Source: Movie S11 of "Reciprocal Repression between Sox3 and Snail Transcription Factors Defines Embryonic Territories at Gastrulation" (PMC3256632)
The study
The authors electroporate DNA into the epiblast (the outer cell layer) of cultured chick embryos at gastrulation to raise or block the transcription factors Snail2 and Sox3, and test what this does to gene expression and cell behaviour.

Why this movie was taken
It belongs to a set comparing cell movements near the primitive streak in embryos given GFP alone, or GFP plus Snail2 and Sox3 constructs, singly or combined. Here the left side of the epiblast was electroporated at stage HH2 with GFP, Sox3 and Snail2 together. Green is GFP, marking electroporated cells; unelectroporated cells are not visible. Single panel, live confocal imaging at 38°C, starting 6 h after electroporation, one image every 10 min for 8 h (about stage HH3+ to HH5). No clock, scale bar or labels are visible in the frames shown; the midline and streak are not marked, and image orientation is not stated.

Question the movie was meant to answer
How do epiblast cells given both Sox3 and Snail2 behave near the primitive streak, compared with cells given GFP alone?

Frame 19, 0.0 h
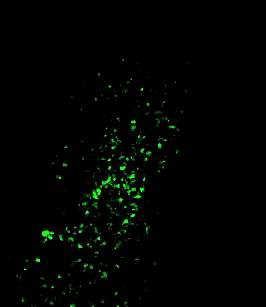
The chick epiblast is an epithelial sheet that supplies all the embryo's tissues. During gastrulation its cells move toward the midline primitive streak, where prospective mesoderm and endoderm cells breach the basement membrane, loosen their junctions and ingress beneath the sheet. From other work, Snail2 acts in ingressing cells, repressing epithelial genes such as E-cadherin and promoting this epithelial-to-mesenchymal transition, whereas Sox3 marks epiblast that stays at the surface, including future neural tissue. Forcing both into the same cells poses a conflict: will they reach the streak and ingress, remain in the epiblast, or leave it elsewhere?

About seven hours after electroporation (this is already the eighth image of the recording), the cells are making GFP, so the plasmids are being expressed, presumably with Sox3 and Snail2, though GFP does not report the level of either. Expression is mosaic: single cells and small clusters of very uneven brightness, probably reflecting different plasmid doses, are scattered through a broad oblique band among unlabelled neighbours. The band is densest midway along its length and thins quite abruptly on one flank. That flank may face the midline, but the streak is unmarked and the limit could simply be where DNA was delivered. One still frame cannot show whether any cell is migrating or has ingressed.

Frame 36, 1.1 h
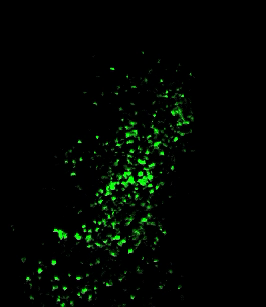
The labelled epiblast is moving as a sheet toward the band's sharply bounded flank. Isolated cells, small clusters and the dense middle travel in roughly the same direction and largely keep their neighbours, as expected of cells carried within an epithelium rather than wandering individually. This strengthens the guess that this flank faces the streak. The advance is even from one image to the next, with no sudden jump, though slow drift of the whole embryo could still add to it.

The movement is not purely rigid. Near one end of the band, the leading edge advances only about 60% as far as the cells behind it, so cells crowd along a distinct boundary. They may be slowing or gathering beside the streak, but whether any have ingressed cannot be seen. The compact bright cluster on the trailing side also becomes elongated and irregular, suggesting local rearrangement.

More cells become detectable and many brighten, probably as GFP accumulates, although better focus could contribute. Sox3 plus Snail2 has therefore not stopped this collective movement so far; whether it differs from GFP-only cells needs that control.

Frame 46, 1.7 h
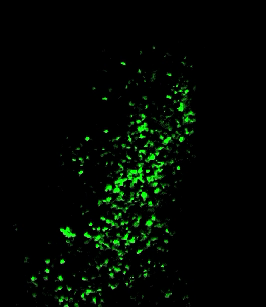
The labelled epiblast is converging on the sharply bounded flank while spreading along it. Trailing and central cells advance steadily, whereas many at the flank move only about half as far or less, so the spaces between them shorten. Cells near one end also climb along the boundary while those near the opposite end shift the other way. Whole-embryo drift cannot produce these differences in speed and direction, so the tissue itself is deforming. In other chick embryos, epiblast converging on and extending along the midline accompanies streak elongation, making this flank a stronger candidate for the streak side.

Scattered cells mostly keep their relative order, and the trailing cluster travels intact, suggesting that cells given Sox3 plus Snail2 largely remain carried by the sheet rather than dispersing. Slowing at the flank could reflect crowding, a barrier or ingression starting. No labelled stream appears beyond it, but deeper or fading cells could be missed in this view.

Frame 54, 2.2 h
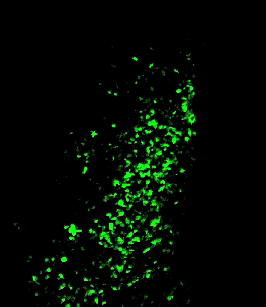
The epiblast keeps converging on the sharp flank, but not at one speed along the band. Cells at the end where the flank is already crowded advance fastest, those midway along the band more slowly, and those toward the opposite end only about a third as far. This gradient implies that the sheet is shearing or rotating as it converges, probably as part of the large-scale flows that feed and lengthen the streak in other chick embryos.

Cells at the crowded flank move about half as far as those behind them or less, and now form a narrower, more compact column. They still have not crossed the boundary in view, so accumulation is clearer than ingression. Retention by Sox3 would fit, but so would normal crowding beside the streak.

On the trailing side, one compact cell becomes star-shaped and the bright cluster cross-shaped while both keep travelling with their neighbours. Short protrusions or local rounding-up are possible, but neither cell nor cluster visibly breaks away.

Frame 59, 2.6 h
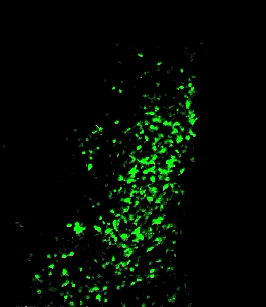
The epiblast keeps converging on the sharp flank while at least one labelled cell probably divides. On the trailing side, near the bright cluster, a round, compact cell becomes two-lobed and then a pair of separate bodies within about 20 minutes, as expected of mitotic rounding and cytokinesis. Sox3 plus Snail2 therefore probably does not block division in every cell.

The star-shaped cell changes differently: its bright centre thins and fine branches spread out, yet it still travels with its neighbours. It may be extending protrusions as its epithelial attachments loosen, an effect Snail2 could produce, but fragmentation of a dying cell fits too.

Trailing cells still outpace most flank cells, some of which barely move, so the tissue between them shortens. The gradient along the band is now shallower, suggesting less shear. A few flank cells near the crowded end fade; descent out of view is possible, as is focus drift, so ingression remains unproven.

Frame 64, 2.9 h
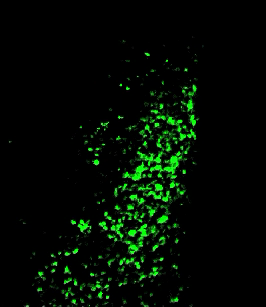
The epiblast keeps converging on the crowded flank, and the flow is again clearly graded. Trailing cells toward the crowded end travel about three times as far as those toward the opposite end, so the shallower gradient at 2.6 h was brief and the sheet is still shearing. The column of flank cells hardly moves, and the gap behind it narrows as the incoming cells pack closer. No labelled cells stream past it, so cells given Sox3 plus Snail2 are accumulating here in this view. Whether any have ingressed below remains unknown.

The star-shaped cell thins into a short row of small, dim pieces while still keeping pace with its neighbours. That now favours fragmentation, probably of a dying cell, over protrusion. The bright trailing cluster opens into several lobes, suggesting that its cells are loosening or changing shape, though none leaves. A nearby irregular trailing cell becomes compact and round, as before mitosis or on losing attachments; its next shape should help decide.

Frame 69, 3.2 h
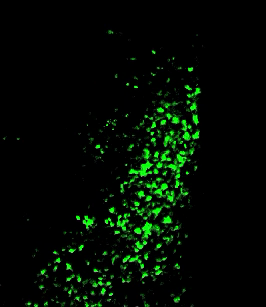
The epiblast is still converging and shearing, but the crowded flank is no longer stalled. Its column of cells creeps forward together, about half as far as the cells behind, so the tissue is still shortening. Cells toward the opposite end again move only about a third as far as the fastest cells. The column may be carried by the tissue it borders, or by slight embryo drift. It still forms a sharp edge, with no labelled cells streaming beyond it.

The trailing cell that had rounded up becomes irregular within about 10 minutes, then is replaced by faint specks where it should have been carried, while the pair beside it travels on intact. That argues against division and favours fragmentation of a dying cell, though sinking out of view is possible. The former star-shaped cell is also scattering into specks. Some overexpressing cells are therefore probably being lost, perhaps from electroporation damage.

Many cells near the crowded end look rounder and more separate, which could mean loosened contacts, but sharper focus would do the same.

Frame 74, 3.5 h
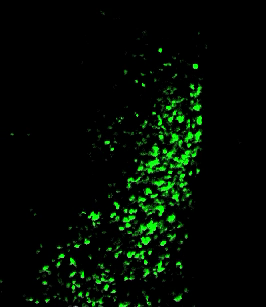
The labelled epiblast keeps converging and shearing, while its crowded flank lengthens slightly. The trailing pair gains on the flank column, closing the gap by roughly 7%, and the column's cells spread along the boundary by a similar small fraction. This is weak support for convergent extension beside a probable streak; it appears only at the crowded end. The column still creeps forward at about a third to half the trailing cells' speed, with no bright labelled stream passing it.

Two or three dim cells or fragments beyond the crowded end behave differently: each moves away from the flank over successive steps, against the sheet and about twice as fast, and they travel roughly in parallel while their brightness varies. Loose or dying cells are possible. Mesoderm cells migrating outward at a deeper level would also travel this way and would better explain the shared direction, but their departure from the sheet was not seen, so ingression is not shown.

The satellite beside the bright trailing cluster dims to a streak while the cluster stays together, so the loosening suggested at 2.9 h has not become dispersal. Most cells given Sox3 plus Snail2 still move with their neighbours.

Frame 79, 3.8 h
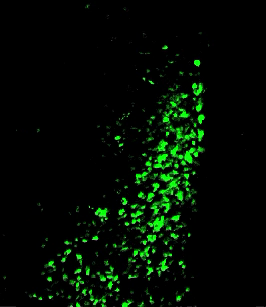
The epiblast is still converging at a steady pace, and its cells keep their neighbours. The trailing pair advances in two similar steps and closes another 8 to 9% of its gap to the flank column, whose cells move less than a third as far. Speed again drops along the trailing side toward the opposite end.

The column itself hardly lengthens now, although the whole flank stretches by 1 to 2%. The support for convergent extension at 3.5 h therefore remains weak, while compaction against the flank is robust. No bright labelled stream crosses it.

Several dim objects are now moving away beyond the crowded end. The first continues outward and is still visible, and at least one other crosses the same region on a similar course, at two to three times the speed of the fastest epiblast cells. Repeated outward travel by separate objects makes cells migrating in a deeper layer more plausible than one piece of drifting debris, but where they left the sheet was not seen.

The former star-shaped cell remains a row of specks carried by the sheet, consistent with death.

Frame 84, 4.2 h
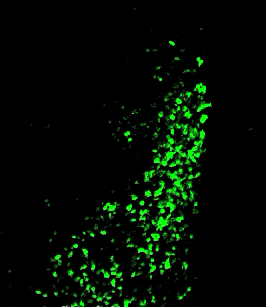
The epiblast keeps converging, and the speed gradient now runs mainly across the band. Trailing cells beside the bright cluster keep up at about 80 to 90% of the fastest cells' speed, so lengthwise shear has eased there, although cells at the far end still move only about half as far. Column cells still move only about a third as far as the trailing pair, which closes another 8 to 9% of its gap to them. Cells are still packing against the flank, and the column does not lengthen.

The column's edge is less smooth. One cell stretches out across it in the last step, and the endmost cell changes from round to lobed. Protrusion would fit loosening attachments, but division or fragmentation could explain the lobed cell, and the stretch is seen only once.

A dim speck already beyond the flank moves farther from it. Past the crowded end, the first outward-moving objects leave the field while another dim one follows a similar course behind them. This continues to suggest a second, separately moving population; neither shows ingression, and no labelled stream crosses the flank.

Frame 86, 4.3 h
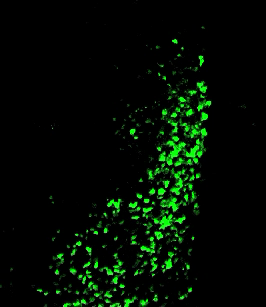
The epiblast keeps converging and packing against the flank, and it again slows toward the opposite end. The trailing pair and bright cluster advance fastest, cells farther down the trailing side move about two thirds to three quarters as far, and those at the far end less than half. The pair closes roughly another 6% of its gap to the column in this one step. Column cells shift mainly along the boundary rather than across it, so the flank may be lengthening by about 1%, weak but in the direction expected beside an extending streak.

The cell that stretched across the edge at 4.2 h now appears as a compact outer body and a separate inner one. Division or two neighbours pulling apart fits better than sustained migration, because the outer body gains no ground beyond the flank.

The trailing cluster becomes forked but stays together, so shape change still has not become dispersal. No bright labelled stream crosses the boundary, and ingression out of view remains untested.

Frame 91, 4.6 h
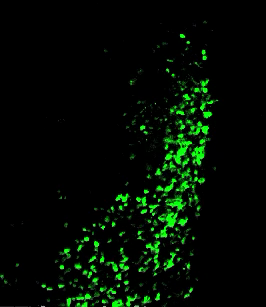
The epiblast keeps converging on the slow flank, and the flank now lengthens more clearly. The trailing pair advances steadily and closes about 11% of its gap to the column, whose cells move roughly a third as far. The cells nearest the crowded end shift along the boundary while those halfway down it hardly move, stretching the flank by about 3%. This strengthens the case for convergent extension beside a probable streak, although cell division at that end adds to it.

One flank cell near that end, long and lobed at first, resolves into two similar compact bodies. That favours division over protrusion or fragmentation, probably for the lobed cell of 4.2 h.

The outer body at the column edge tapers to a thin point and reaches about twice as far outward as its neighbours move, so the 4.3 h reading that it gains no ground no longer holds. Protrusion or stretching could explain this, but its main body remains at the edge, and no labelled stream follows.

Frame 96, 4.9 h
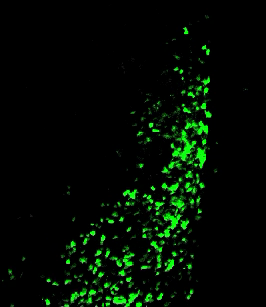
The epiblast keeps converging on the slow flank, which lengthens from both ends. The trailing pair closes about 12% of its gap to the column, whose cells barely advance. Along the flank, cells midway down the column stay put while those on either side shift in opposite directions, stretching it by about 3 to 5%. This is better support for convergent extension than movement at one end alone. Toward the opposite end, trailing cells nearly match the pair's speed but travel obliquely, opposite to nearby flank cells, so the sheet also shears.

The pointed body at the column edge dims and disappears, so it was not the start of an outward stream. Faint specks appear well beyond the flank, but cannot be traced to it. The pair formed by the probable division stays together.

On the trailing side near the crowded end, outward movement becomes widespread for the first time: a scattered set of dim objects moves away from the flank, against the sheet, in nearly a tenth of the labelled area, where earlier only a few isolated ones did. Individuals fade in and out of view, so loose debris cannot be excluded, but a deeper layer of migrating mesoderm now fits better.

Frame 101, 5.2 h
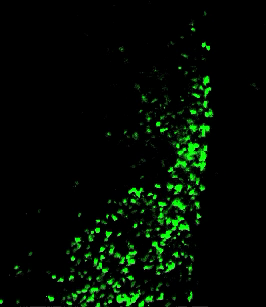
The epiblast keeps converging on a nearly stationary flank, which goes on lengthening from both ends. The trailing pair closes another 12% or so of its gap to the column, while most column cells barely advance. Cells beyond the crowded end shift one way along the boundary and those in the lower flank shift the other, stretching it by roughly 5%. Its persistence since 4.6 h makes convergent extension beside a probable streak the best reading.

On the trailing side near the crowded end, a looser population of dim objects has spread. Several now lie farther from the flank than any did there before, against the flow of bright cells that keep their neighbours. This scattered spread favours mesoderm migrating beneath the sheet over stray debris, although individual paths are ambiguous and no ingression was seen.

Not every dim object fits: one initially bright cell behind the column fades to specks with little outward travel, suggesting death or descent out of view. No labelled stream crosses the flank.

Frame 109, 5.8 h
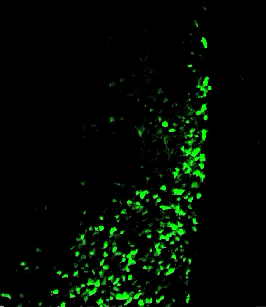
The epiblast's convergence slows while its flank keeps lengthening and a second, loose population spreads the other way. The trailing pair and the forked bright cluster now advance at less than half their speed of an hour earlier; the pair still closes about 16% of its gap to the column, whose cells shift slightly back toward the band. Cells beyond the crowded end and those in the lower flank continue to separate along the boundary, by roughly 6%, and the column's dense bright mass narrows and breaks into smaller bodies. Convergent extension fits, perhaps with some cells dropping below. The two bodies left by the probable division at the crowded end merge into one elongated body, so daughters may be overlapping, or that division was misread.

Behind the column, a dim, partly branched haze widens beneath or among the incoming bright cells. Farther out, two dim objects can be followed over several images moving away from the flank, about three times as fast as the pair approaches it. This strengthens the case for mesoderm migrating deeper, so some cells given both factors have probably ingressed, although no descent was seen here.

One of the trailing pair enlarges and becomes smoothly round, as before mitosis, but has not divided. No labelled stream crosses the flank.

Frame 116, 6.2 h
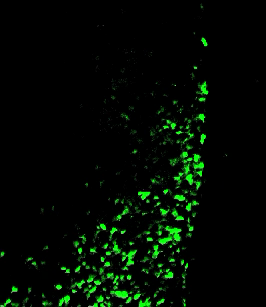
The epiblast stops converging along most of the band while a loose population migrates outward more convincingly beneath it. The forked bright cluster, carried steadily toward the flank until about 5.4 h, now gains almost no ground; only cells just behind the column at the crowded end still close in. The flank itself edges back toward the band and lengthens by roughly 3 to 6%, mostly as its lower cells move away from the crowded end.

One dim, irregular cell behind the column can be followed moving away from the flank and toward the crowded end, becoming stretched and branched, at least twice as fast as the pair moves inward. Other dim objects take similar paths, outward motion covers about a sixth of the labelled area, and new dim cells appear deeper in the band, while bright cells keep their order. This motile, ragged behaviour fits mesoderm beneath the sheet better than debris, so Sox3 probably does not keep every Snail2-expressing cell from ingressing. The descent itself remains unseen, and later dimming could be movement out of focus.

The rounded member of the trailing pair becomes lobed, then small separate bodies appear beside it: division or fragmentation. No labelled stream crosses the flank.

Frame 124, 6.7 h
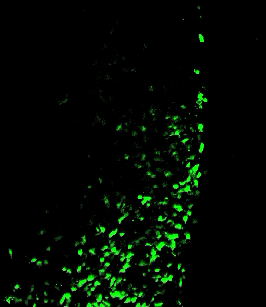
The epiblast has stopped converging over most of the band, while the looser population beneath it keeps spreading outward. The forked bright cluster no longer gains on the flank and only cells just behind the column still creep toward it. The remaining gap shrinks partly because the flank edges back; slight embryo drift could contribute to that shift.

The flank stretches almost entirely beyond the crowded end, where the endmost bright cell and the column separate by roughly 12%. The column and lower flank slide together the other way at a steady pace, about twice that at 5.8 h, so elongation is now local rather than spread along the flank.

A dim, ragged object behind the column can be tentatively followed away from the flank, far outpacing the incoming cells, and more separate dim bodies fill the space it left. This continues to favour migrating mesoderm, and hence ingression of some cells given Sox3 plus Snail2, though descent is still unseen.

Column cells form a branched chain reaching inward, then partly separate, perhaps rearranging or loosening. The rounded member of the trailing pair breaks into several dim, irregular pieces while its companion stays compact. That weakens division; fragmentation, or loosening into the ragged layer, fits better. No labelled stream crosses the flank.

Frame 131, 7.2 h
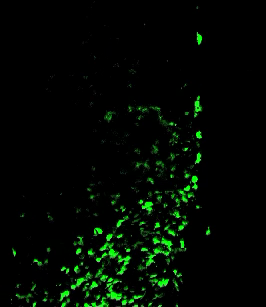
The epiblast has stopped converging, and its flank now stretches at one end and compacts at the other. The forked bright cluster gains nothing on the flank. The column slides steadily away from the endmost bright cell, lengthening that stretch by roughly 8%, while it gains on the lower flank. Convergent extension along the whole flank therefore no longer fits well. In other chick embryos the fully extended streak then regresses, its node moving posteriorly (PMC3394114), which could drag tissue this way, but axis direction and stage here are guesses.

One small labelled cell now crosses the flank. It starts dim at the edge, moves outward over successive steps, brightens and tapers while nearby flank cells edge back. It may be reaching the streak or passing it, though its depth is unknown and no stream follows.

Behind the column, dim ragged cells form a branched arc around an emptier area, and outward movement spreads to about a third of the labelled area. In other HH4 chick embryos, mesoderm leaving the streak forms a shifting meshwork of adhering cells around cell-free holes (PMC12578438); the arc would fit that, as would an optical section cutting a curved layer. A rounded trailing cell shows a dark cleft, perhaps division.

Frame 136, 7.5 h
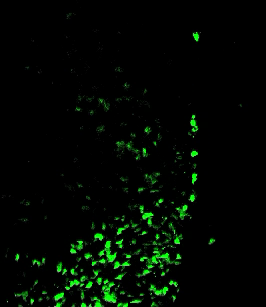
The epiblast goes on sliding along the flank rather than converging on it, and the dim cells beneath keep moving outward. Column cells keep their order and travel together away from the endmost bright cell, which barely moves, so whole-embryo drift cannot explain the slide. Cells midway across the band follow about half as far and the rounded trailing cell about a quarter, while spacing between column and lower flank shortens by roughly 6%. Motion strongest beside the presumed midline and weaker laterally strengthens the case for streak regression, as expected near HH5, though stage and axis remain guesses. Nearly all of the change falls in the last step, when every part of the sheet moves three to five times its usual distance in proportion. Images are probably missing there, so this is about four intervals of the same slide rather than an acceleration.

The dim arc behind the column shifts outward and breaks into separate clumps, so it was not a stable chain. These cells move across or against the column's slide, which fits a separate, migrating mesoderm layer.

The cell that crossed the flank ends farther out but dimmer, still without a stream behind it. The rounded trailing cell's cleft closes without separation, so division there is unsupported.

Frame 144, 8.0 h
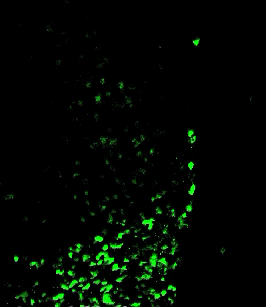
The epiblast still slides along the flank rather than converging, while a separate population migrates across it. Column cells keep their order and move steadily together, at the same pace as around 7.2 h (the apparent pause near 7.9 h is a repeated image). The endmost cell now follows at about half their speed, so that stretch lengthens only a little. Lower flank and trailing cells lag further, and the flank ahead of the column shortens by about 5%. Streak regression remains the best guess.

Behind the column, dim cells move outward and toward the crowded end as a broad, loose population, across about a third of the labelled area and slightly against the column's slide; one clump can be followed over successive steps, loosening as it goes. This shared, independent path is good support for mesoderm beneath the sheet, though a nearby dim cell drifts toward the flank.

The cell beyond the flank moves farther out, and a second speck there does too; both may be ingressed cells crossing the presumed midline.

Cells given Sox3 plus Snail2 thus partly stay in the sheet and partly leave it, very probably by ingression; whether this differs from GFP alone needs the control.

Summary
The chick epiblast carries cells as an epithelium toward the midline streak, where some undergo EMT, ingress and spread as mesoderm. From 0 to about 5 h, labelled cells converge as a sheet on a sharp flank, very probably the streak side: the companion GFP-only movie draws the streak along just such an edge. They mostly keep their neighbours, crowd there (2.2–4.3 h), and the flank then lengthens (4.6–5.8 h), as expected of convergent extension. At least one cell probably divides (2.6 h) and a few probably die (2.9–3.5 h).

A few dim cells move outward, against the sheet, from about 3.0 h. From 4.8 h this becomes a sustained flow, growing from under a tenth of the labelled area to about a third by 8.0 h, while the once-crowded upper flank is reduced to a few bright bodies. Ingression followed by migration beneath the sheet explains both best, although sliding also moved cells away from that flank. Convergence slows from 5.2 h and has ended over most of the band by about 6.2 h. The sheet meanwhile slides along the flank from about 5.4 h, perhaps with streak regression.

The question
With its companion movies, this one largely answers it: cells given Sox3 and Snail2 converge on the streak together, and many then ingress and migrate away. The authors' tracking of three cells in this recording fits: each reaches the flank in the bright sheet at about 5–6 h, then turns back outward. In the Sox3-only movie cells pile up at the same kind of edge and almost none move back outward; in the Snail2-only movie most of the labelled field does. Cells with both lie between, so Snail2 appears to overcome the block imposed by Sox3, though not in every cell by 8 h. Each condition is one embryo, and GFP does not report either factor's level. The GFP-only movie is too hazy to count outward movers, so whether the rate here is normal stays open.

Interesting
1. Outward-moving cells are dim, while cells in the sheet are bright. The three tracked cells are bright on arrival and much dimmer after turning outward, so going deeper, out of the focal plane, explains the dimness better than a low plasmid dose. Confidence is moderate: there are three tracks, and later positions fall in crowded, dim regions. Z-stacks through the flank would test it.

2. A thin row of bright cells persists along the flank at 8.0 h, after most of its crowd has gone. The Snail2-only movie also keeps a bright row along its edge while other cells leave, so Sox3 need not be holding them. They may be normal midline or streak cells. Photoconverting them, then staining for E-cadherin and midline markers, would test this.

3. Tissue flow switches from converging to sliding along the flank between about 5.2 and 6.2 h, as outward migration grows. I am confident of the switch, moderately of streak regression as its cause; the seeming acceleration at 7.5 h is probably a gap in the images. Loss of cells from the sheet could also end its convergence. Brightfield imaging with a node marker would test this; GFP-only embryos would show whether the timing is normal.

